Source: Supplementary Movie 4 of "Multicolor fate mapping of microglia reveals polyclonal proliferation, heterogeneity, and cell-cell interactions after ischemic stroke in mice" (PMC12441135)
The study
The authors block the middle cerebral artery of female mice for 30 min, then restore blood flow, and follow microglia, the brain's resident macrophages, using multicolour fate mapping. In these Microfetti mice (Cx3cr1-creER; R26R-Confetti), tamoxifen given 6 weeks before the stroke makes microglia randomly express one of four fluorescent proteins, which their progeny inherit.

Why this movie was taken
It is one of several live recordings of neighbouring microglia of different colours, in acute brain slices (250 µm) cut 8 weeks after the stroke. Green should be cytoplasmic YFP and magenta cytoplasmic RFP, as in the paper's figures; different colours mark cells of different clones. Spinning-disk confocal, 40x objective, one z-stack per minute for 10-15 min. The file opens with a title card and has numbered parts; part 4 is a time series of a single z-plane, with a printed clock (last frame 00:10, apparently hours:minutes) and a 3 µm scale bar. The earlier parts were not checked.

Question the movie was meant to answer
How are the differently coloured cells positioned relative to each other, and what do they do over minutes?

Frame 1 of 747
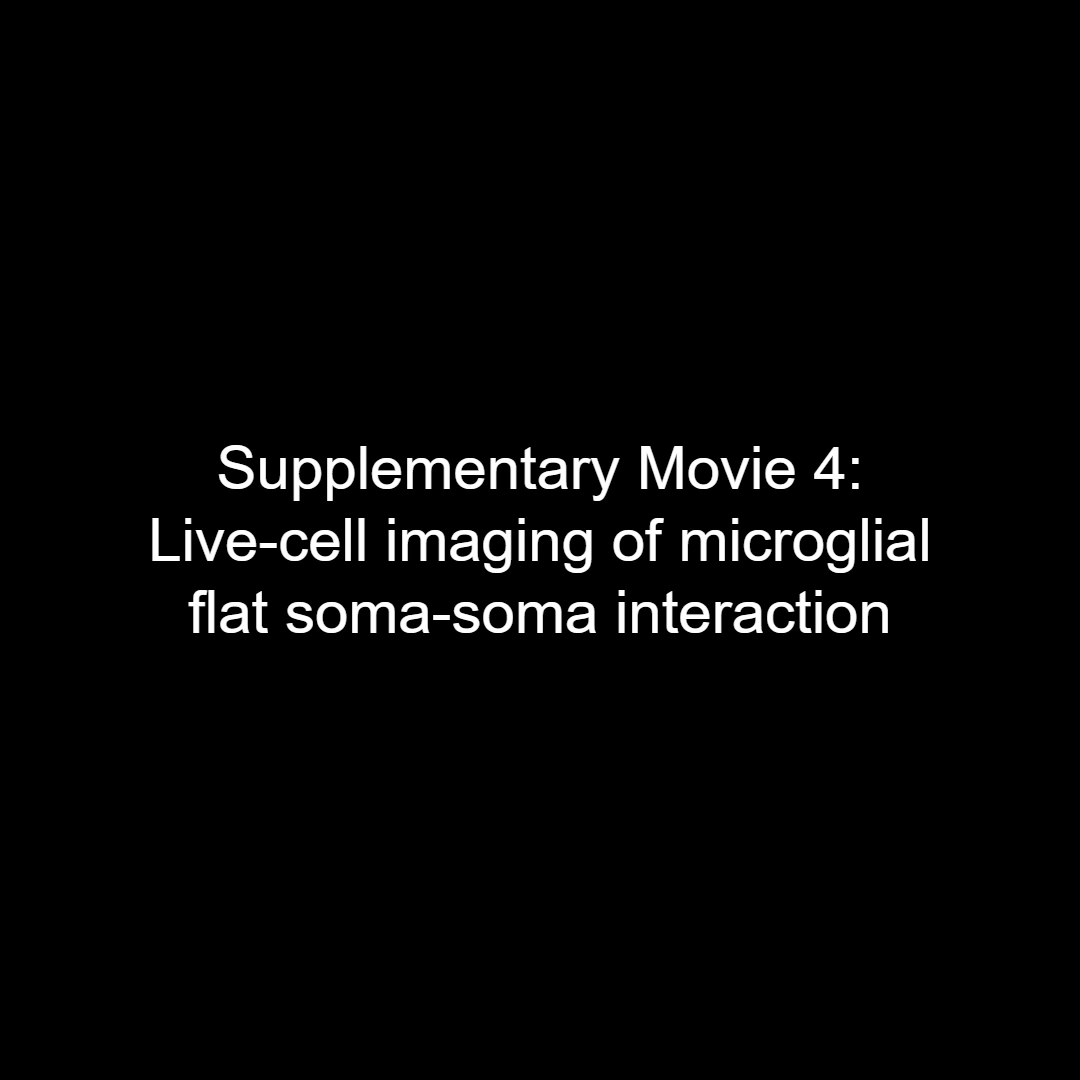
Microglia are the brain's resident macrophages. In healthy tissue each cell usually holds its own territory: the soma stays nearly still while actin-driven processes extend and retract over minutes, sampling synapses, vessels and debris, and neighbouring somata stay well apart. Work on stroke shows that ischaemia breaks this spacing, as dying neurons release ATP and other damage signals and microglia near the lesion retract processes, move and proliferate. Here tamoxifen made microglia recombine Confetti before the stroke, so each recombined cell and its progeny carry one inherited fluorescent protein. A YFP cell beside an RFP cell therefore should not be its sister from a post-stroke division, and direct contact between them would suggest that separate lineages came together or were already neighbours. Cytoplasmic label fills each cell but does not mark its membrane, so touching, wrapping and engulfment must be judged from how the two cytoplasms fit together in depth and over time.

No cell is visible yet. The opening card names the subject as a "flat soma-soma interaction", the authors' term, probably meaning cell bodies apposed along a broad, flattened face. Whether the cells do this 8 weeks after stroke, and whether that contact holds, slides or breaks over minutes, remains to be seen.

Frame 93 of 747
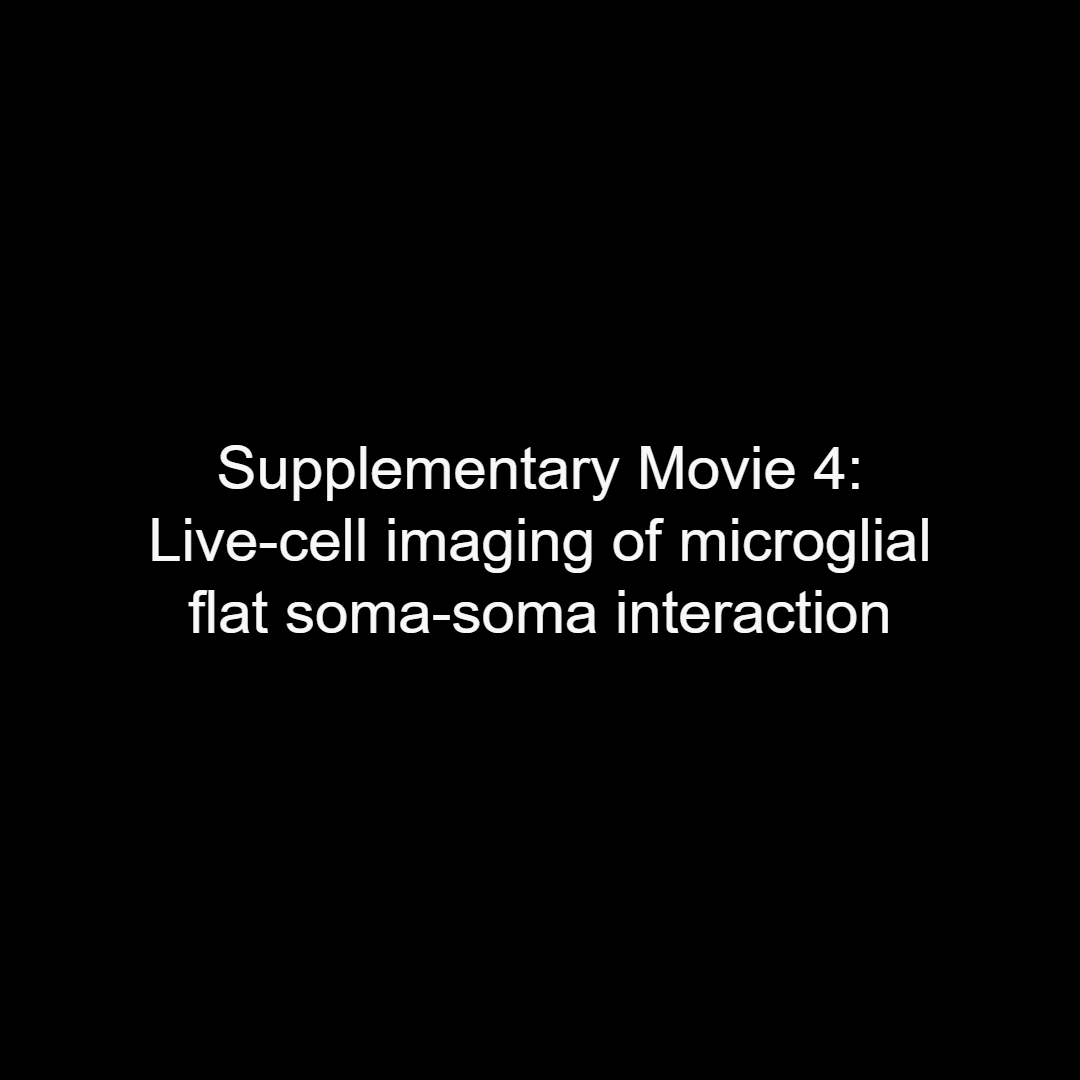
The microglia have not come into view yet: the movie still shows its title card, so this interval carries no information about how the YFP and RFP cells sit against each other or move, and no biological time has been recorded. The open question stands as before, whether cell bodies of different clones truly share a flattened face and whether that contact lasts over minutes.

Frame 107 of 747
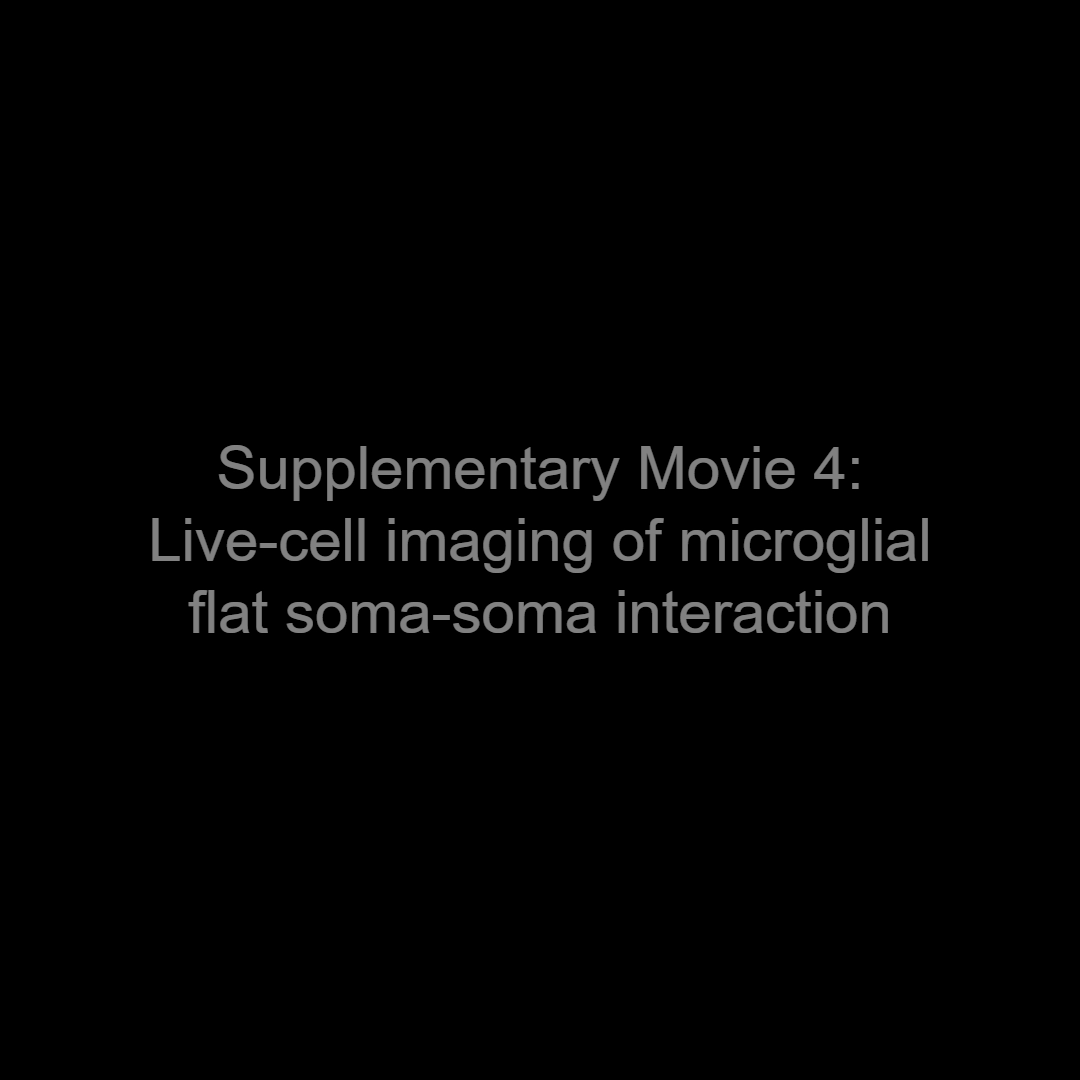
The microglia are still out of view: only the title card is fading, so no cell, contact or process has been recorded, and the dimming is an edit that says nothing about YFP or RFP signal. Nothing here supports or weakens the idea that cell bodies of different clones share a flattened face 8 weeks after stroke.

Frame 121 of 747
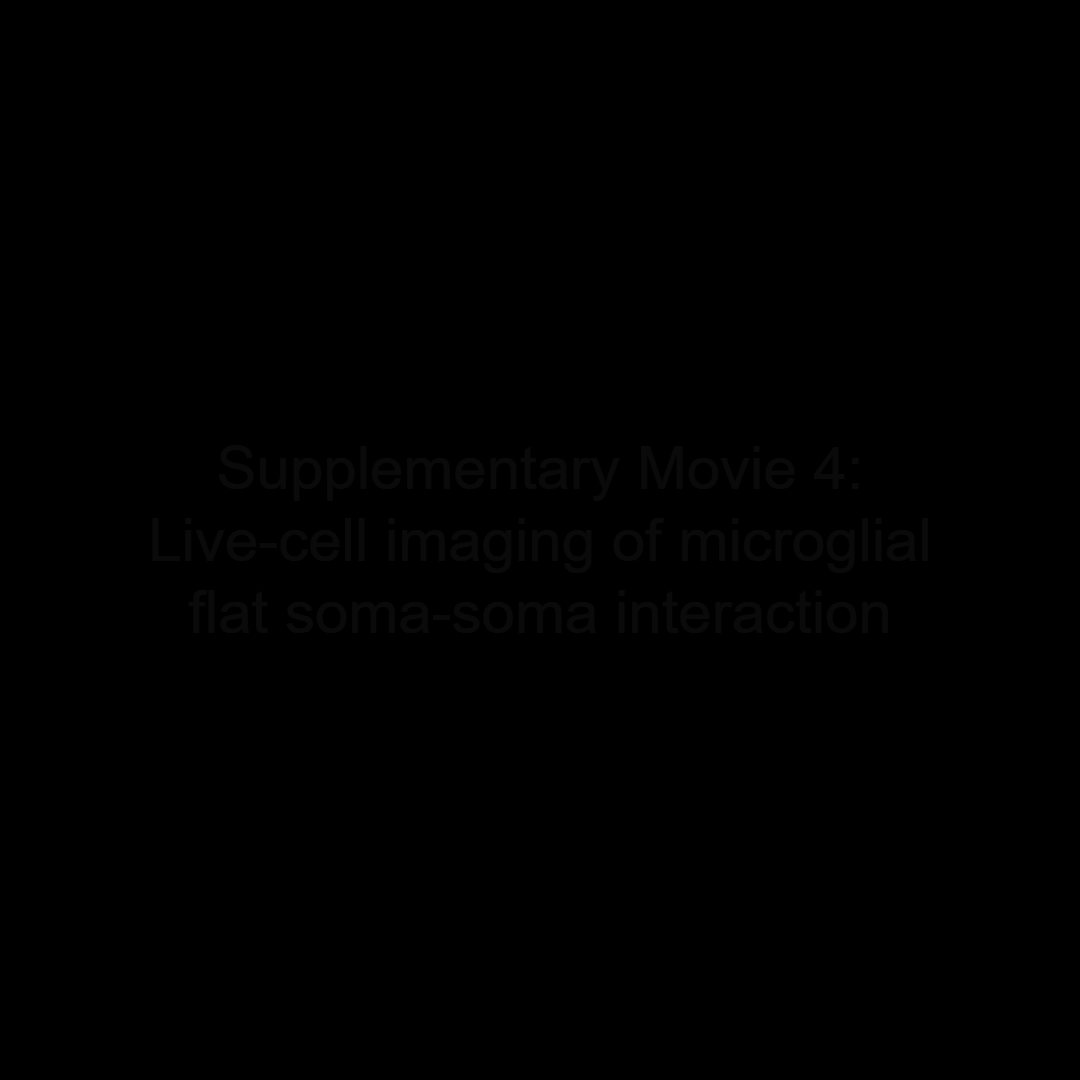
No microglia have appeared yet: the title card has faded almost to black, and even with the frame strongly brightened only its lettering remains, with no YFP or RFP cell body or process behind it. The interval therefore adds no biological time and leaves open how cells of different clones sit against each other 8 weeks after stroke. When the cells do appear, the first thing to establish is whether the YFP and RFP somata meet along a broad face through several depths, since two cells lying one above the other could look joined in a single projection.

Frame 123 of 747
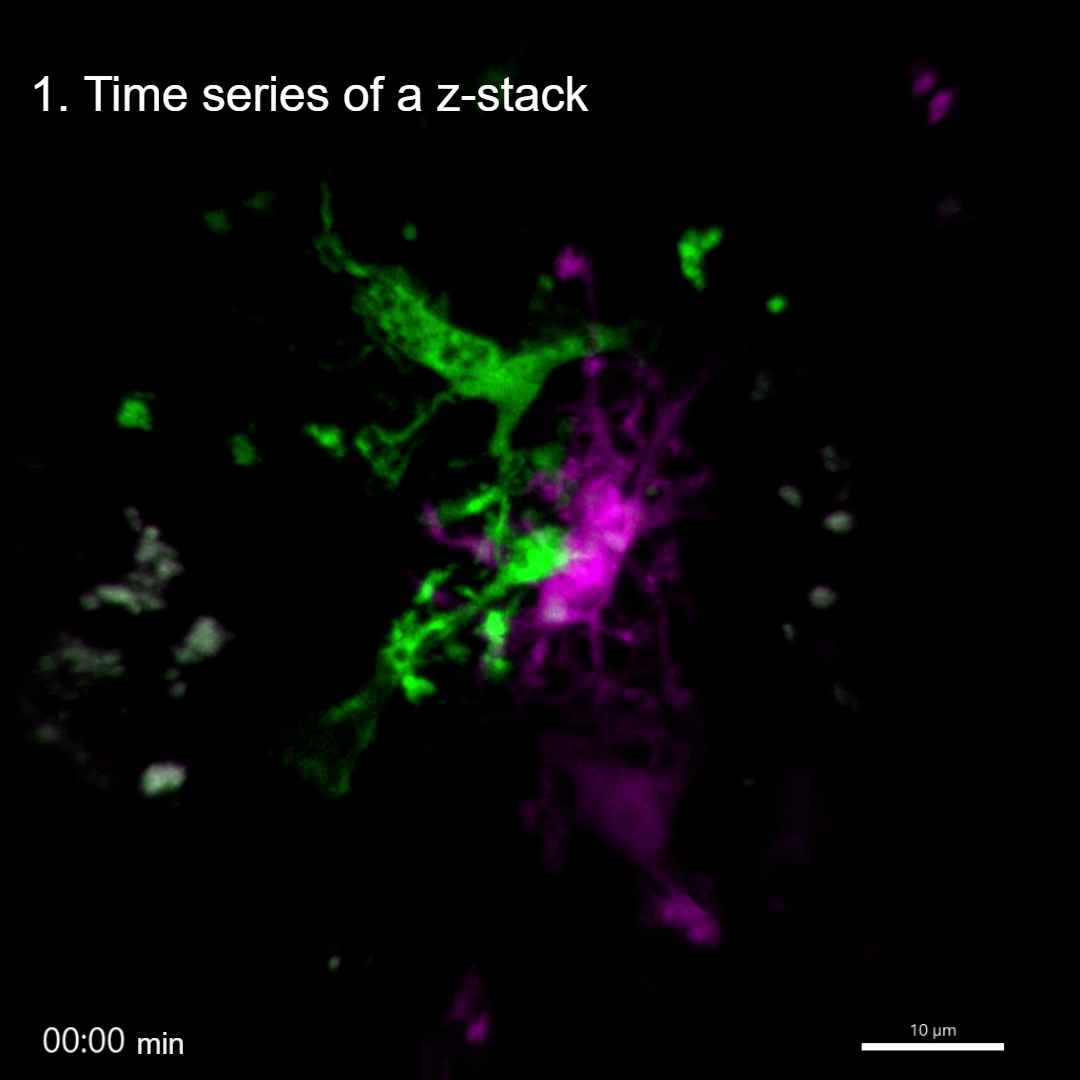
At the start of the recording, microglia of different labels lie closely packed instead of holding separate territories. A compact YFP body, probably a soma, abuts the flank of an elongated RFP soma about 10 µm long, and the two meet along a front of several micrometres, as "flat" contact would predict. Their processes also intermingle: the RFP cell is bushy, with many short branches, some reaching past the YFP body. A second, larger YFP cell sends a branch toward the junction. It could be a clonal relative, but a shared colour does not prove that. Round unlabelled holes riddle its cytoplasm, probably vacuoles, phagosomes or lipid droplets.

Pale spots in both channels, some over the RFP soma, could be lipofuscin autofluorescence, so they are not evidence of engulfed YFP. If this is a projected stack, overlap in depth could mimic contact. The clock reads 00:00, so stability is untested.

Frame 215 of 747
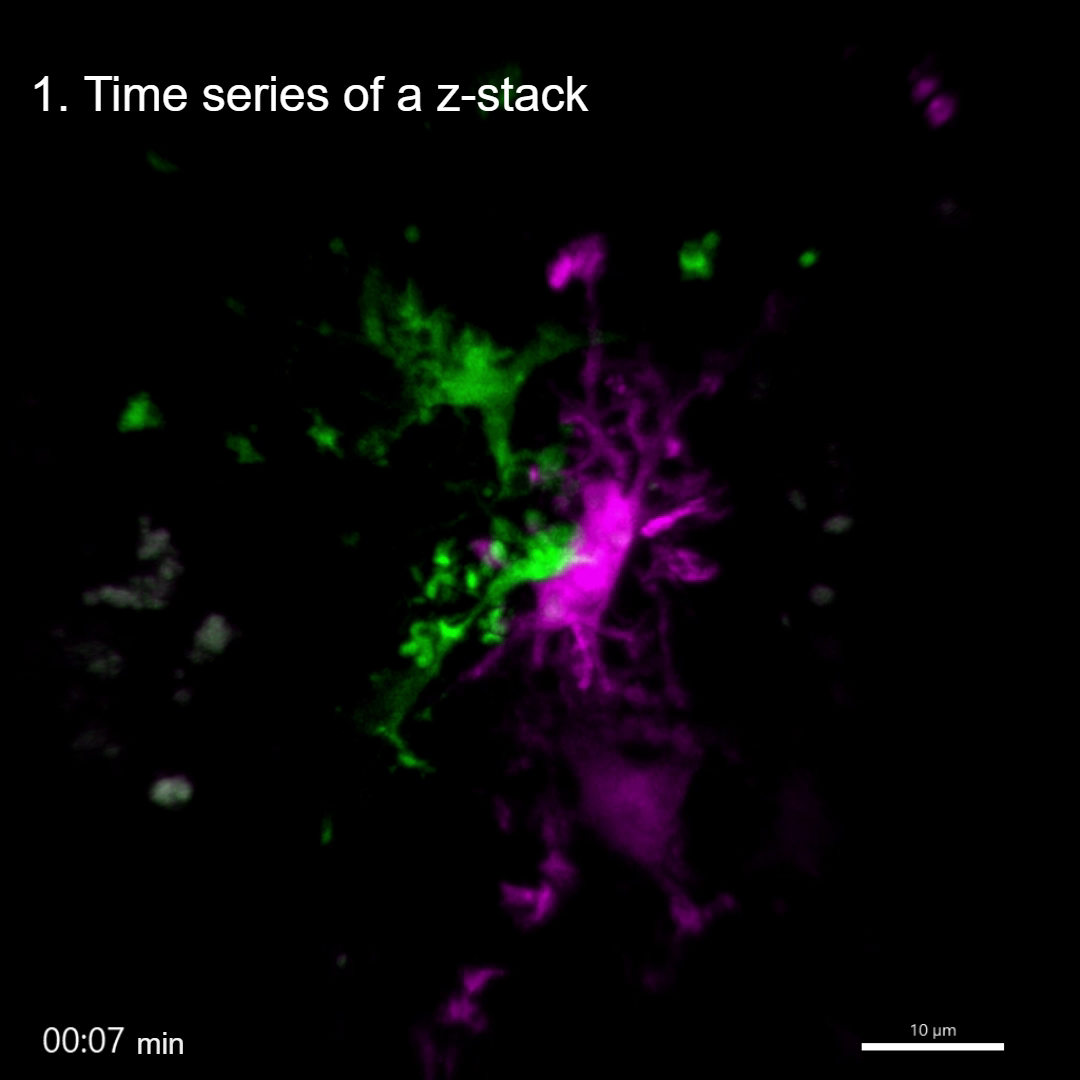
Over seven minutes the two differently labelled cells keep their bodies together, yet the YFP body probes its neighbour. It stays against the same flank of the RFP soma without sliding or separating, and at 4 min it sends out a thin finger about 2 µm long that overlies the RFP soma. The finger is gone at 5 min and back, about 1.5 µm long, at 7 min. It is probably an actin-driven filopodium, but a z-stack view cannot tell whether it runs across the RFP surface or into a fold of it.

The small YFP cell's distal arm loses its broad fan within about a minute, then re-extends and ends in a thin hooked tip. The RFP cell sprouts finer branches, and by 7 min has a bright finger and a curled, sheet-like protrusion facing away from the contact. Touching a neighbour has therefore not halted surveillance.

The larger YFP cell withdraws its long outer process over the first few minutes, and its body later becomes ragged. Both labels and the pale autofluorescent spots dim together until 5-6 min and partly recover by 7, which favours focus drift over bleaching; some processes may only have left the imaged depth.

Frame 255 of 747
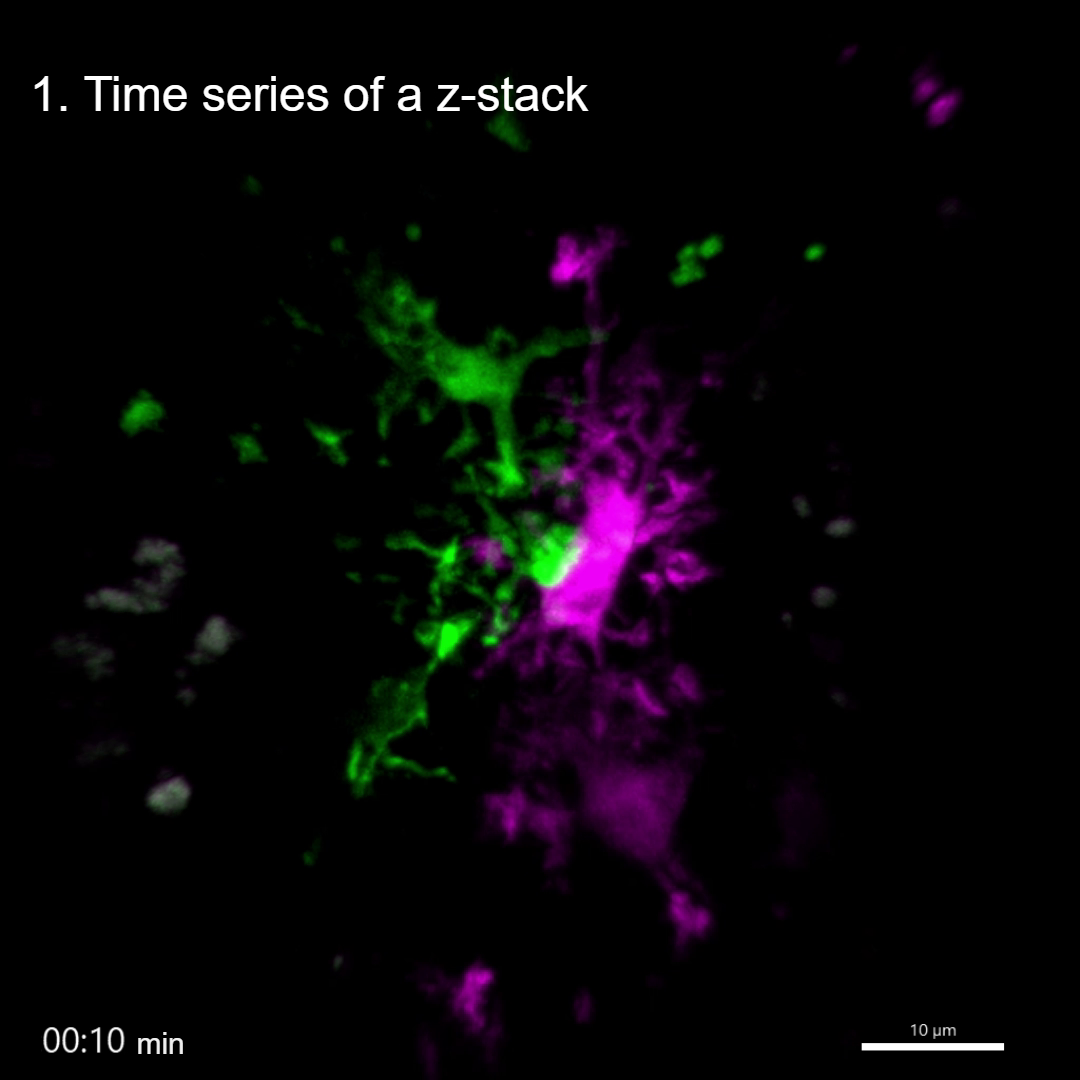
The two clones' cell bodies stay joined through 10 min, while the YFP finger over the RFP soma goes through a full cycle: it lengthens to about 3 µm at 8 min, is a short stub at 9 and has gone by 10. The YFP body then looks compact and rounded, and its face follows the RFP soma along a straighter front, where a pale band marks overlap of the two labels. That fits two cortices pressed flat with brief probing between them, not wrapping, though blur in depth could add to the band.

Farther out, remodelling is quick. The small YFP cell's hooked arm reaches out as a thin process by 8 min, shortens and thickens by 9, then forks by 10. Its apparent advance of 8-10 µm in one minute far exceeds the 1-1.7 µm/min measured for processes drawn to ATP in brain slices (PMC10929239), so much of it may have entered the imaged depth. The RFP cell replaces its bright finger with shorter branches.

The larger YFP cell looks more sharply outlined again, as focus drift would predict. Its lower branch ends in a broadened foot near the small cell's processes, but shared label hides any boundary.

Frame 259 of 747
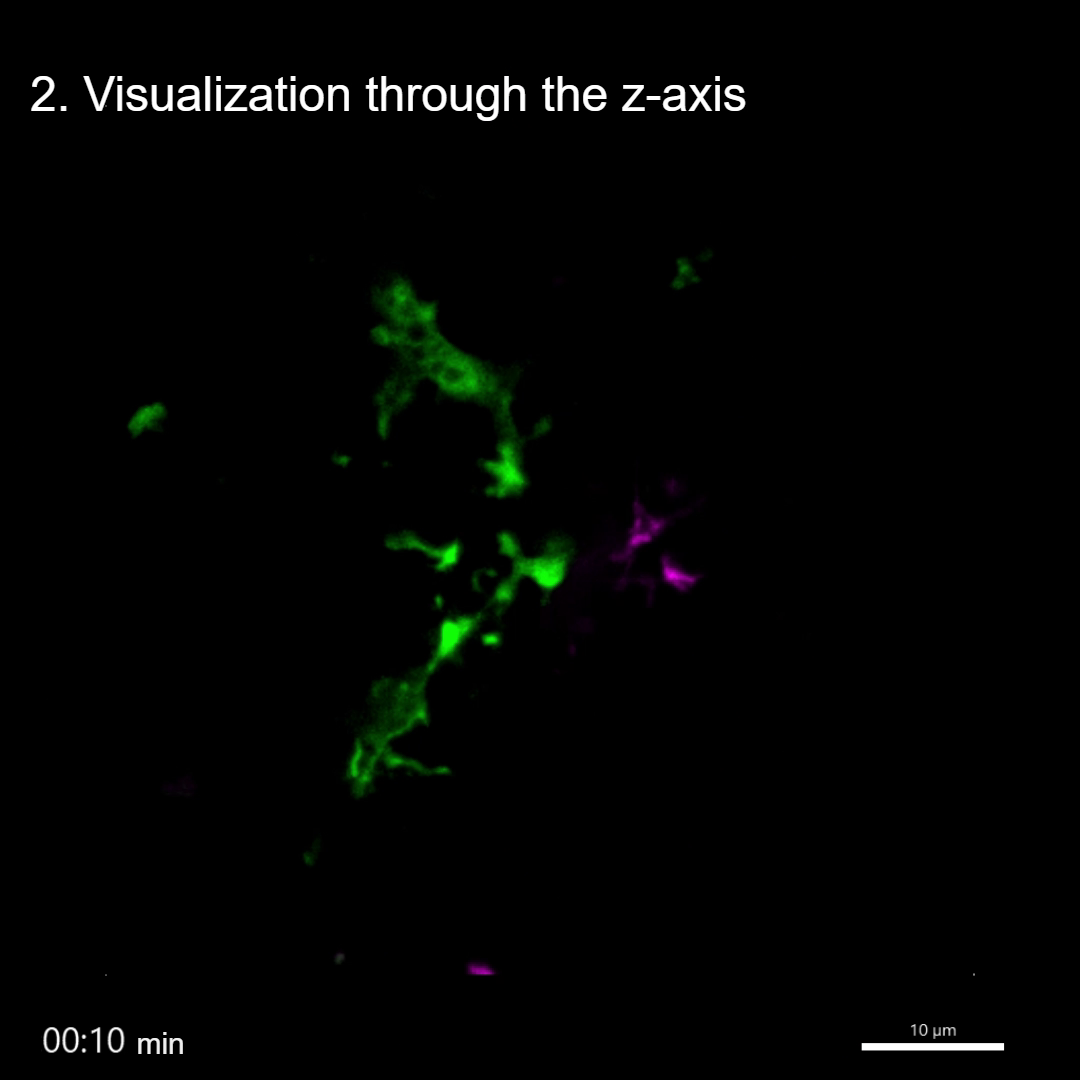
The clock stays at 10 min, so the cells have not moved: the view now steps through depth, and at this level the two clones' cell bodies do not meet. The compact YFP body appears as a knob about 3 µm across, probably the edge of a soma, while the RFP soma is reduced to a faint haze beside it and only a few RFP branches farther out are sharp. The RFP soma therefore lies mostly at another depth, so the pale band in the earlier view may partly be overlap. Whether the bodies share a flat face depends on the sections still to come.

The section does show the small YFP cell's architecture: a beaded process runs from its body through a bright swelling into a thin sheet with a thicker rim, which carries the distal branches. That supports the arm belonging to this cell. The larger YFP cell's holes remain dark within one section, which favours true vacuole-like compartments in its cytoplasm, though one could be the nucleus.

